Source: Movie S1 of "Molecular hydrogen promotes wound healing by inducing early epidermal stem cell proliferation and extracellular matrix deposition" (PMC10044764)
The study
The authors treat mice with full-thickness skin wounds with hydrogen gas and study healing. Alongside this, they grow several human cell types in culture with or without hydrogen-rich medium and examine their behaviour.

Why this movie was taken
It is part of the cell movement test. Human embryonic lung fibroblasts (line CCC-HPF-1, "HPF") were seeded at 5,000 per well in a 96-well plate, labelled with Actin-GFP (green, marks actin in the cells), and filmed on a Cytation 5 live-cell imager for 24 h. Here they are in DMEM medium into which gas from a hydrogen generator had been injected for 30 min; a companion movie shows normal medium. Single panel, green fluorescence. The caption says images were taken every hour but that 0, 4, 8, 12, 16, 20 and 24 h were used; the file has about 25 frames, so the exact interval is unsure. No clock is printed. Scale bar 1000 µm.

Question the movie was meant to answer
How do individual fibroblasts move over 24 h in hydrogen-rich medium, and how does this compare with normal medium?

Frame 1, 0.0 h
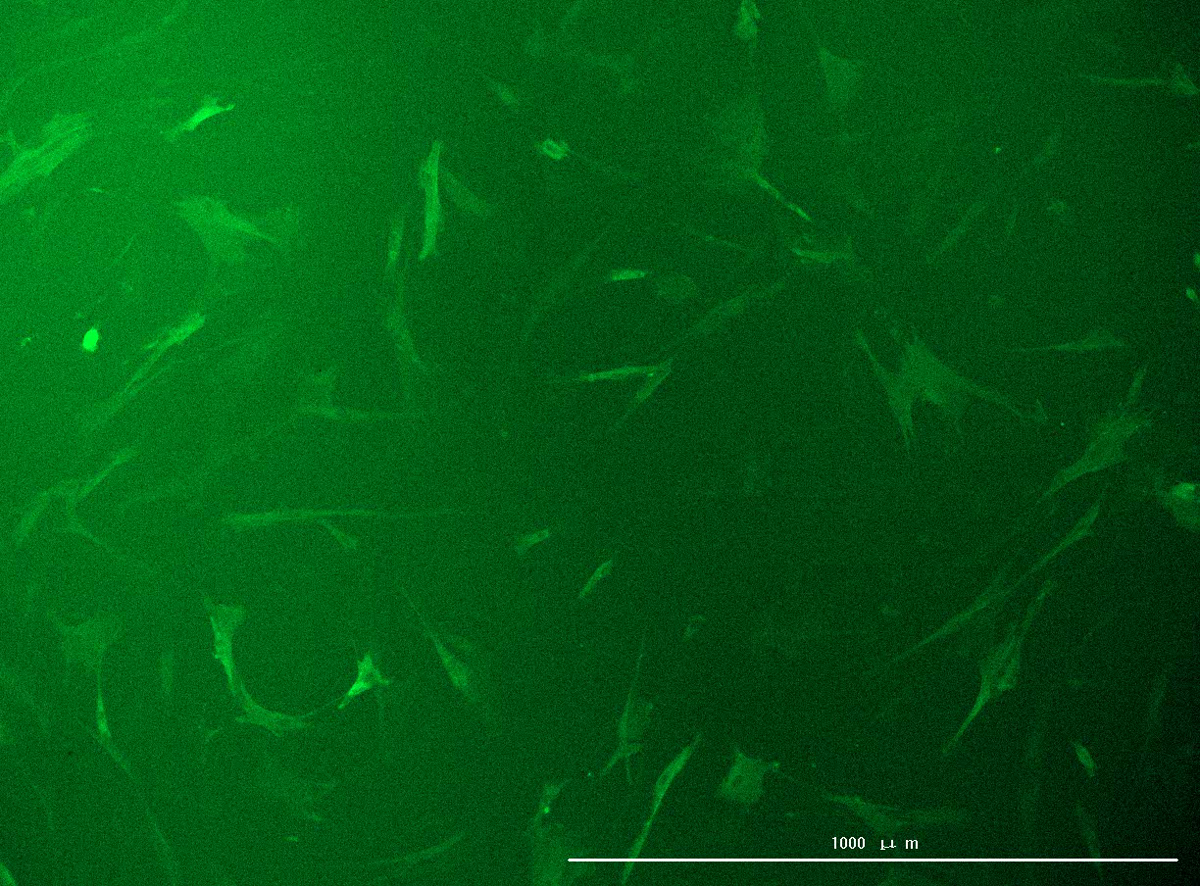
These human lung fibroblasts are already attached, spread and polarised, the state from which a mesenchymal cell crawls. Most are spindles or multi-pointed triangles, some 200-400 µm long, with broad ends and thin tapering processes. A fibroblast normally moves by polymerising actin at a leading lamella, gripping the substrate through integrin adhesions, and pulling its rear forward with actomyosin contraction; slow detachment of the rear leaves a long tail. Actin-GFP reports where actin is, and the lengthwise streaks in the large cell at the upper left edge are probably stress fibres. Signal varies greatly between cells, likely from uneven labelling and cell thickness, though the uneven background also prevents direct comparison of brightness.

The cells are sparse, with open substrate between most of them and only occasional contacts, so crowding should constrain few of them. Their long axes point in many directions, with no shared alignment and no wound edge to steer them, so the test is of largely unguided migration. A few are short and compact, and one, near the left edge, is small and very bright, perhaps rounded for division, poorly attached or dying.

The experiment asks whether hydrogen-rich medium alters this crawling. Dissolved hydrogen readily escapes from open medium, so exposure may be strongest early. One frame cannot show speed or direction, and any hydrogen effect needs the normal-medium movie.

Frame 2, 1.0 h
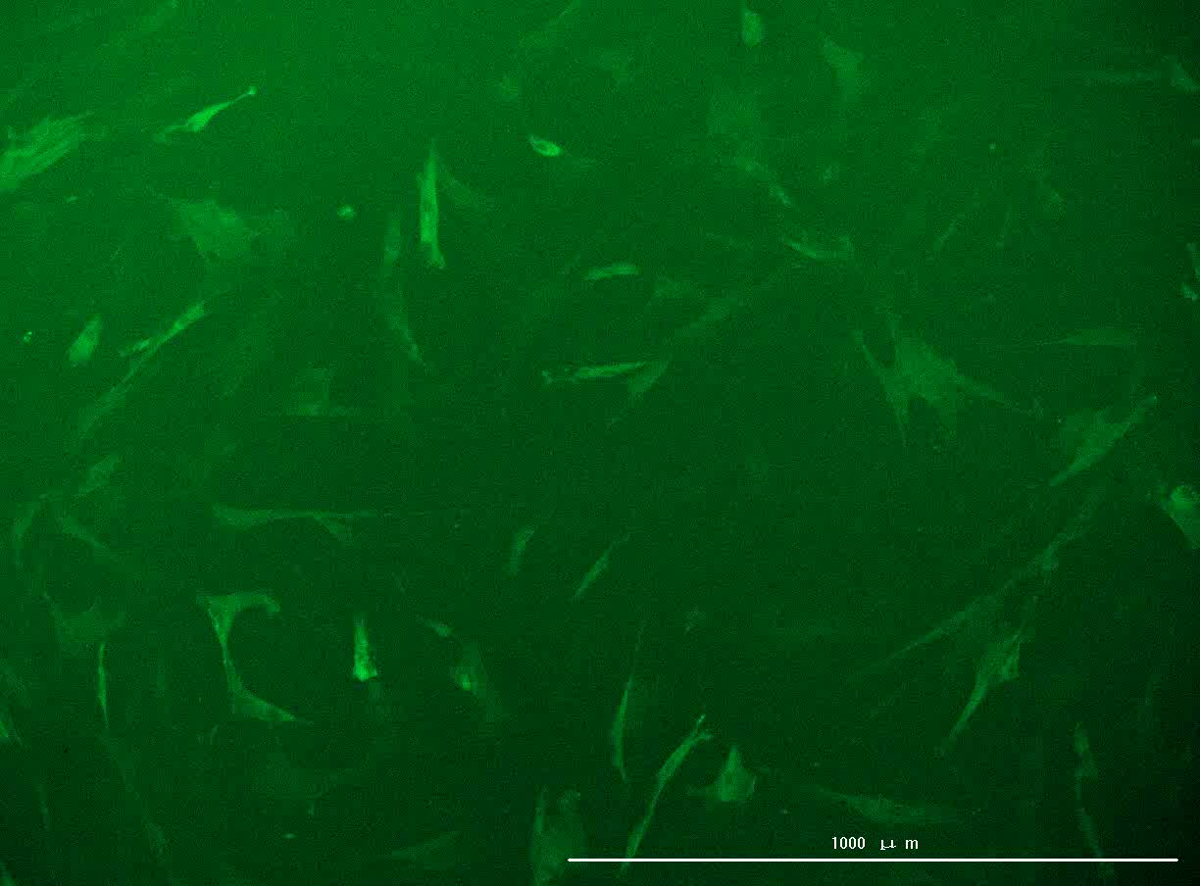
The fibroblasts are mostly reshaping their ends rather than travelling far: in this first interval they extend and withdraw processes while most cell bodies stay close to where they were. The clearest case is the curved cell at lower left and its bright neighbour, whose tapering processes nearly met. Both have withdrawn there; the neighbour is now a wedge with a broad end, and the curved cell has pushed a new arm, roughly 50 µm long, from its opposite end. This could be contact inhibition of locomotion, in which touching fibroblasts retract and repolarise, but chance retraction would look the same.

The small, very bright cell has lengthened and dimmed, so it is probably spreading, which makes death less likely; division was not seen. The large multi-pointed cell at right hardly moves, perhaps held by many adhesions. The whole field is dimmer, so lower signal need not mean actin loss. No shared direction has emerged.

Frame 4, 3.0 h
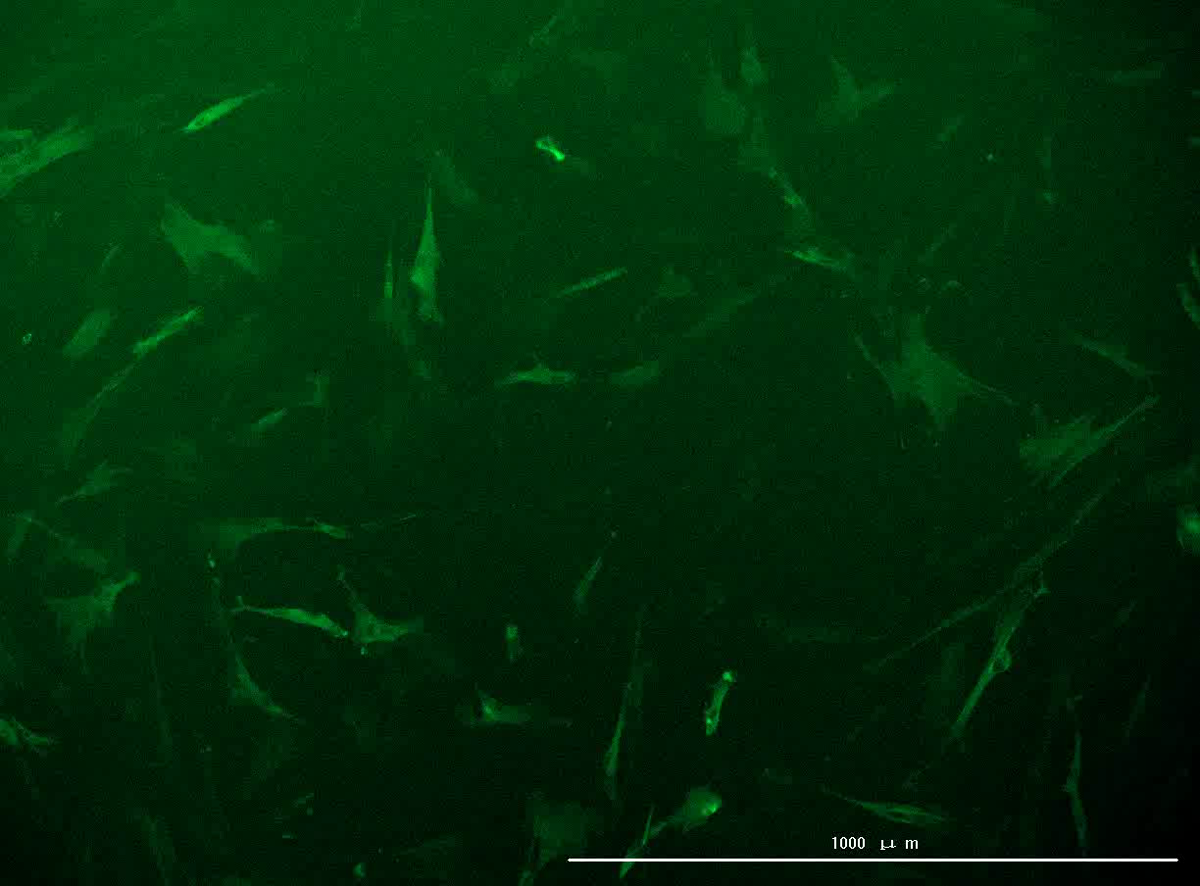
The fastest fibroblasts are now truly translocating, by shortening, releasing from a neighbour and re-extending. The central spindle shows this order: it shortens and brightens by 2 h, probably as contraction gathers its actin into a smaller, thicker body. By 3 h it has crawled about 100 µm away from its partner, opening a gap and spreading a pointed front, roughly 50 µm/h.

At lower left, the "curved cell" of my 1.0 h note was probably two overlapping cells: its upper part came free as a compact, ruffled polygon, then stretched into a spindle now touching the former wedge, leaving a thin process behind. That wedge has spread into several points. Their renewed approach weakens the case for contact inhibition there.

The small bright cell near the left edge keeps spreading, growing from about 40 µm long at the start to about 90 µm as its signal thins out. It was therefore a rounded cell laying down adhesions, not a dying one, and no daughter appears. A different compact, bright cell at upper centre stays in place and narrows at its waist, which could be contraction or a late division. The large multi-pointed cell remains anchored. Directions still differ between cells.

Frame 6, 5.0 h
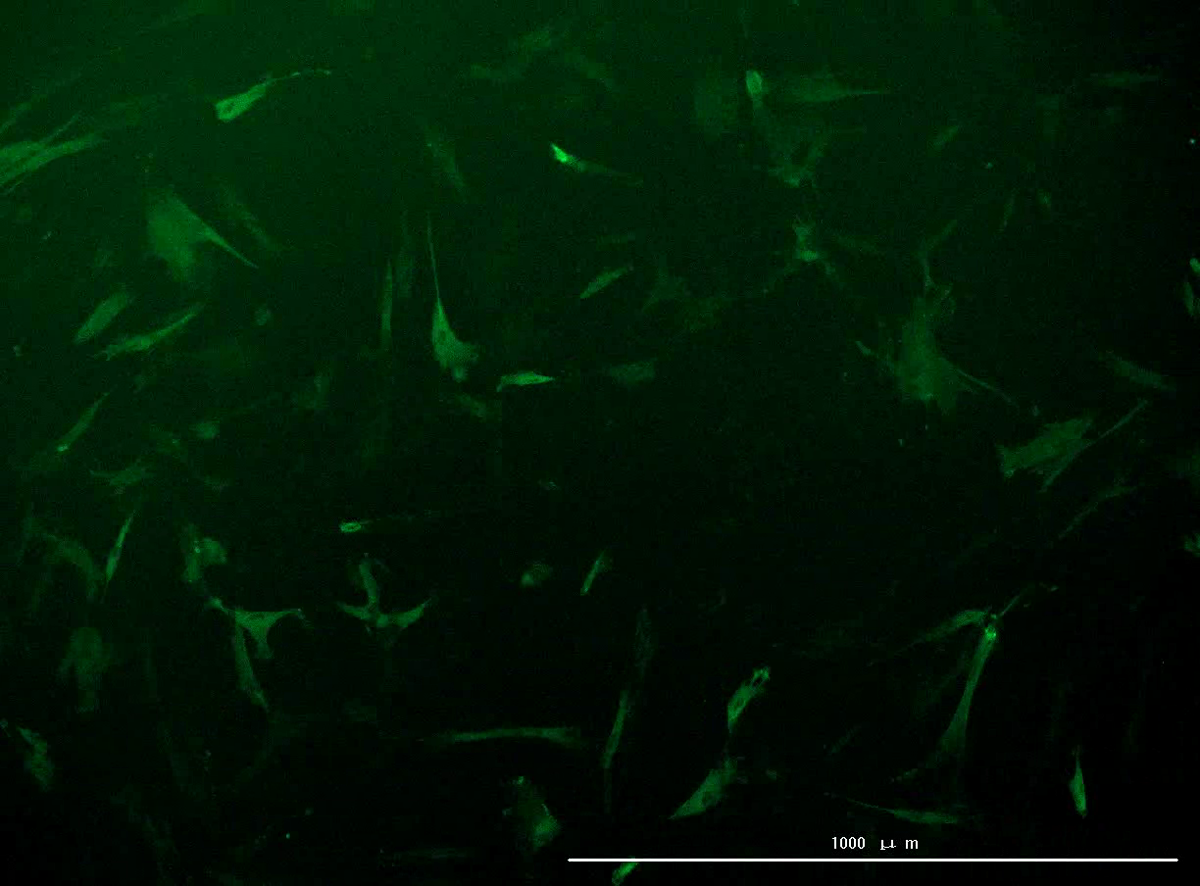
Leading-edge advance and slow rear release now show clearly in the spindle in the upper left-centre. Its lower end splays into prongs at 4 h; by 5 h the body has moved roughly 100 µm that way, probably pulled by actomyosin, behind a broad front and drawing out a thin tail. Another spindle near the upper left edge instead slides toward its narrow end, so a broad end does not reliably mark the front.

At lower left, the touching pair stays together through 4 h, then both cells reshape into several arms and a gap opens. This second separation partly restores the case for contact inhibition, without proving it.

The central spindle pulls its leading end back at 4 h, shortening to about 60 µm, then re-extends the same way by 5 h for a net gain of only about 20 µm. It keeps its heading, but its earlier burst has stalled. The compact bright cell at upper centre now has a tapering process, unless a faint neighbour overlaps it; I see no division. Directions remain mixed, and the anchored cell reshapes in place.

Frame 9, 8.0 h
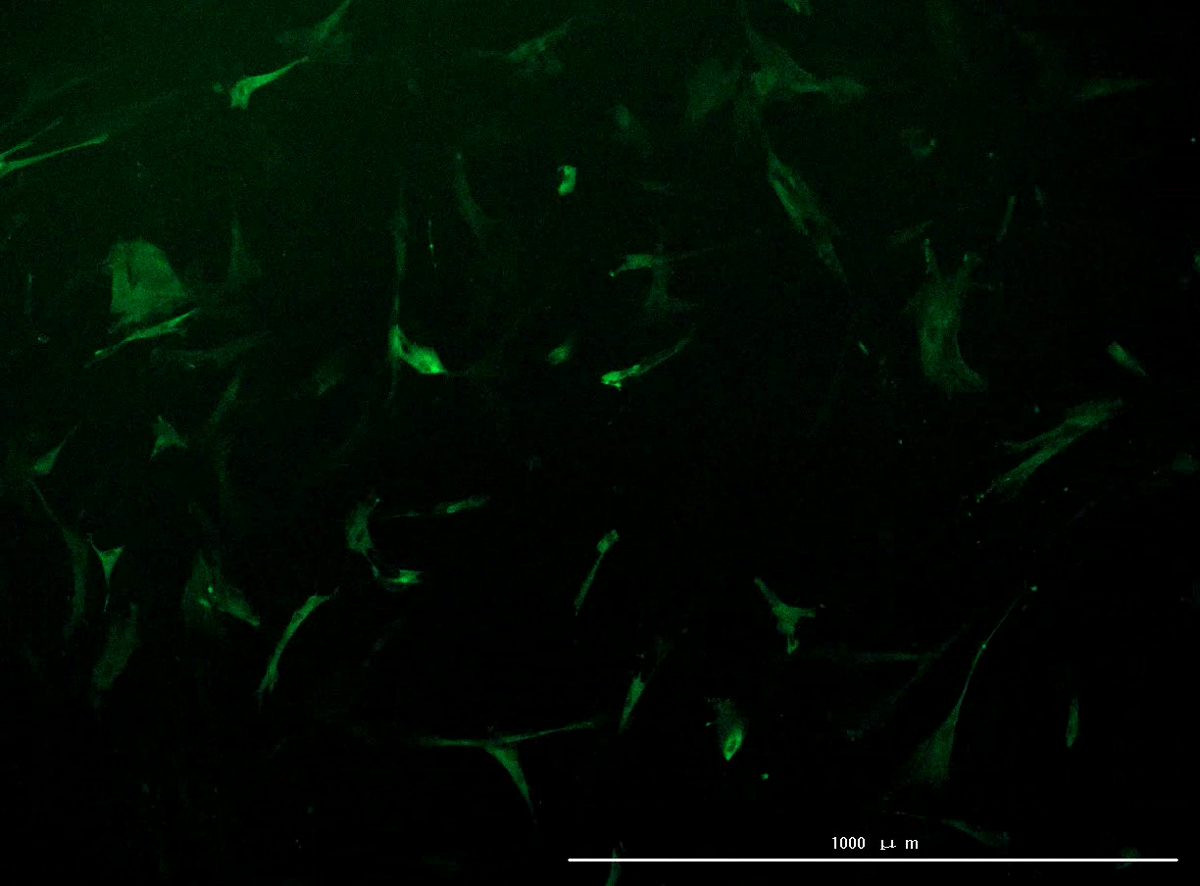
Rear release is now the most visible part of the crawling cycle. By 6 h the upper left-centre spindle has lost its long tail, leaving a thin beaded strand that still stays on the substrate at 8 h, probably membrane torn off at old adhesions. Freed, the cell becomes compact, repolarises sideways and reaches a thin neighbour. The lower-right spindle is at an earlier stage: its body advances while a beaded tail of roughly 250-300 µm remains anchored.

Contacts have mixed outcomes. Lower-left cells link into a chain at 7 h that breaks by 8 h, whereas a cell meeting the horizontal spindle below stays attached. Contact inhibition is therefore not uniform, and tension could also break links.

The central spindle reverses: between 5 and 6 h its body probably moves about 115 µm back toward its former partner and rounds up, then by 8 h it appears elongated, although that faint partner may overlap it. A left-side spindle rounds at 6 h and re-spreads by 8 h, so rounding need not mean death; division is unproven. The process on the compact upper-centre cell stays behind as a separate faint streak at 7 h, so it was a neighbour's. The cell that spread near the left edge slides against the broad flat cell and probably overlaps it by 7 h. Directions remain mixed.

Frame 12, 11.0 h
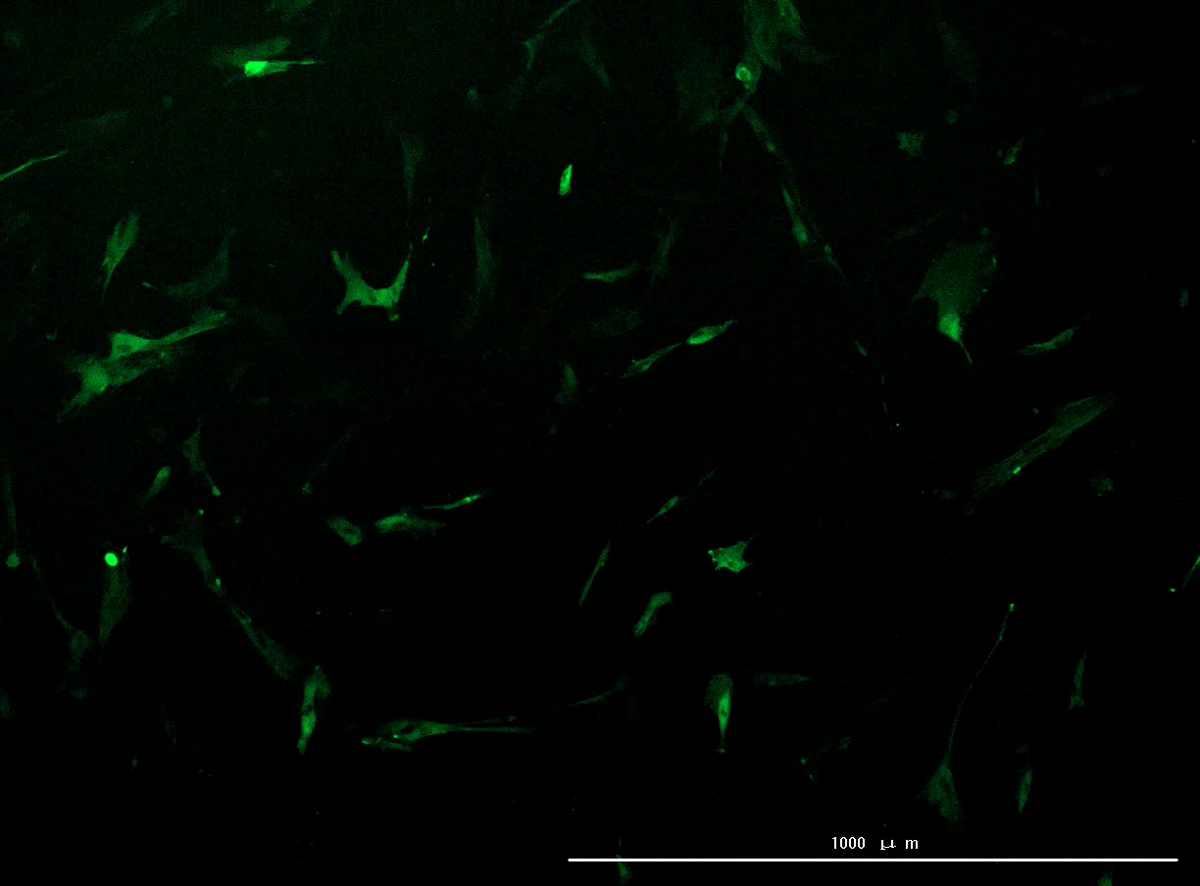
The fibroblasts keep separating overlapped neighbours and repolarising. At the centre, the elongated shape at 8 h was probably two cells, as I suspected: the bright one slides along its faint partner and past it, travelling about 150 µm and coming clear by 11 h as a separate short spindle. The two cells thus cross without the recoil that contact inhibition would predict. The broad flat cell at left also resolves into an upper spindle and a lower mass. Two cells had met there by 7 h and no rounding precedes the split, so overlap fits better than division.

The upper left-centre cell travels roughly 120 µm along its thin neighbour, becoming a two-armed crescent, one arm of which may be that neighbour. The three-pointed cell at lower right-centre migrates about 140 µm, lengthening before re-spreading with a ragged, probably ruffling edge.

The "anchored" cell at right now polarises and starts to move, with a broad fan opposite a bright, tapered end, probably contracting actin unless a small cell overlaps it. The lower-right spindle's long tail finally slips at its tip.

At lower left, the spindle that rounded at 6 h becomes triangular, narrows, brightens and is a ball again by 11 h. A second rounding within five hours suits unstable adhesion better than mitosis, though detachment or death remain possible.

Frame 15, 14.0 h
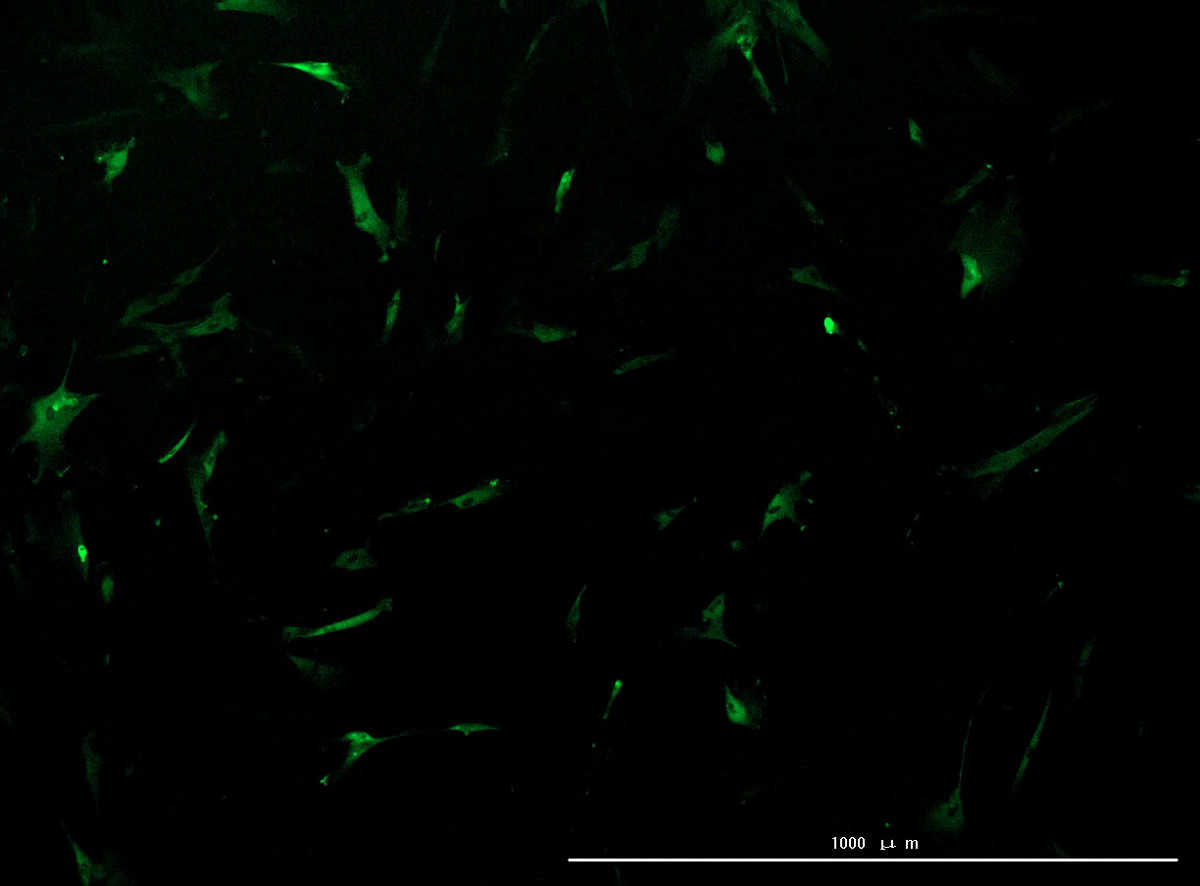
The fibroblasts are repeatedly rounding, re-spreading and repolarising. The lower-left ball elongates by 12 h and is a spindle by 13 h, so it was not dying; no clear daughter pair shows. Nearby, the spindle lying roughly upright rounds with a knobbly edge at 12 h, then re-spreads across its old axis by 14 h, probably as adhesions loosen and rebuild elsewhere.

The bright central cell moves about 200 µm, compacting into a ball by 13 h; weak adhesion could allow drift, so this need not all be crawling. The crescent-shaped cell lets go of a small spindle at 12-13 h, probably the thin neighbour it had been joined to, and moves on.

The overlapped left-side pair fully separates, and the lower cell travels roughly 100 µm, becoming star-shaped. The horizontal pair below pulls apart but stays joined by a thin strand.

The formerly anchored cell at right is now crawling steadily. Its fan leads, its bright, tapered end follows, and both advance about 70-100 µm together while the thin process trailing at 12 h is gone by 13 h. This is the layout of one polarised cell, with a wide lamella in front and contracted actin behind, although a small passenger cell is not excluded. Directions remain mixed.

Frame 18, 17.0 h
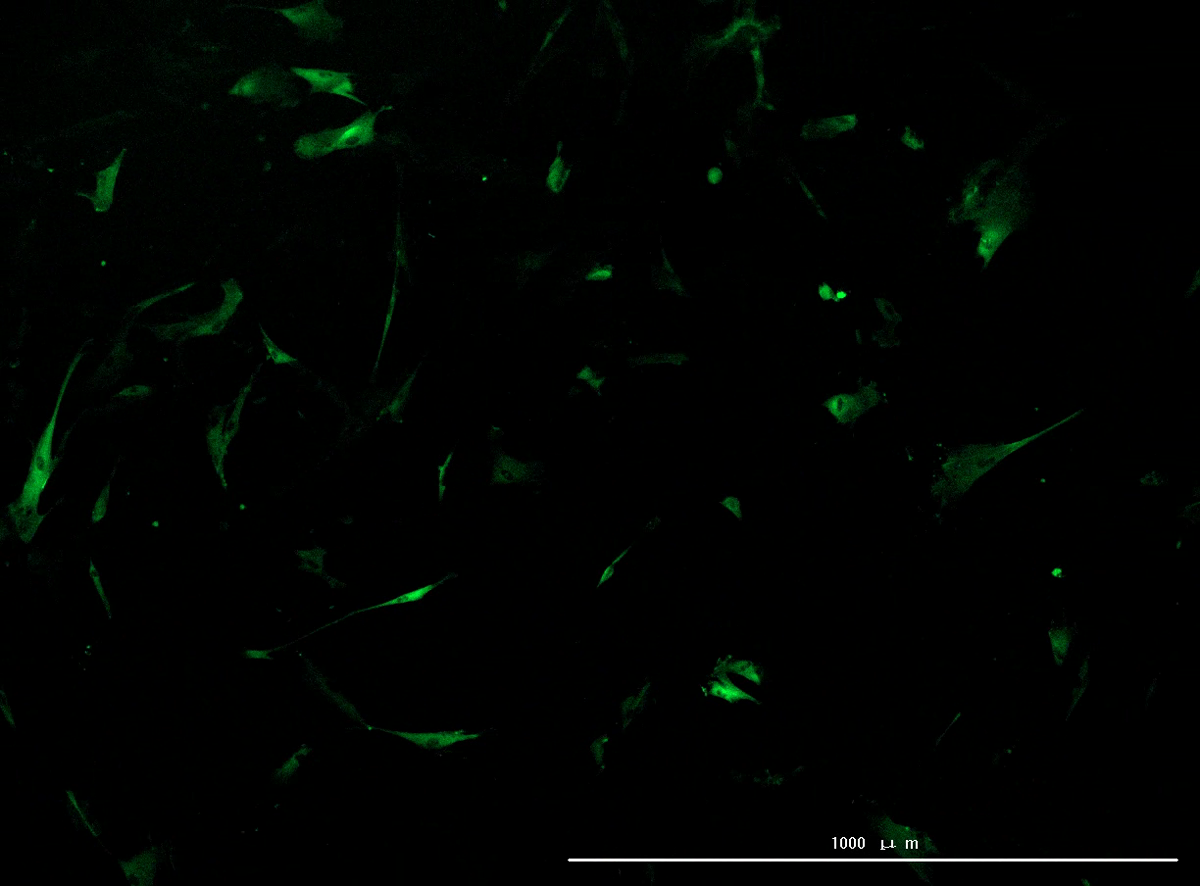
The fibroblasts are still fully motile, and several now show clear front-rear polarity. The star-shaped cell at the left edge drops its side arms by 15 h and becomes a spindle roughly 340 µm long, with a broad leading end and trailing tail; its nucleus advances mainly in that first hour. The large spindle at right spreads a fan opposite a narrowing tail. Above it, the once-anchored cell keeps crawling fan-first, about 75 µm in three hours, with what looks like a nucleus in its bright rear. The spindle that rounded at 12 h, now the more horizontal cell above the old horizontal pair, moves its body about 115 µm while its rear stays anchored, drawing out a thin strand, so protrusion and traction outpace adhesion release.

The upper left-centre cell instead contracts into a ruffled polygon at 16 h, then extends across its old axis, probably rebuilding its adhesions. The cell at right-centre keeps one course for about 200 µm, near 65 µm/h.

The close, ragged-edged pair at lower centre are converging neighbours, not daughters. The bright central cell that was a ball at 13 h has slowed; it elongates at 15-16 h and now appears as two unequal round bodies, so division, blebbing or death remain possible. Directions remain mixed.

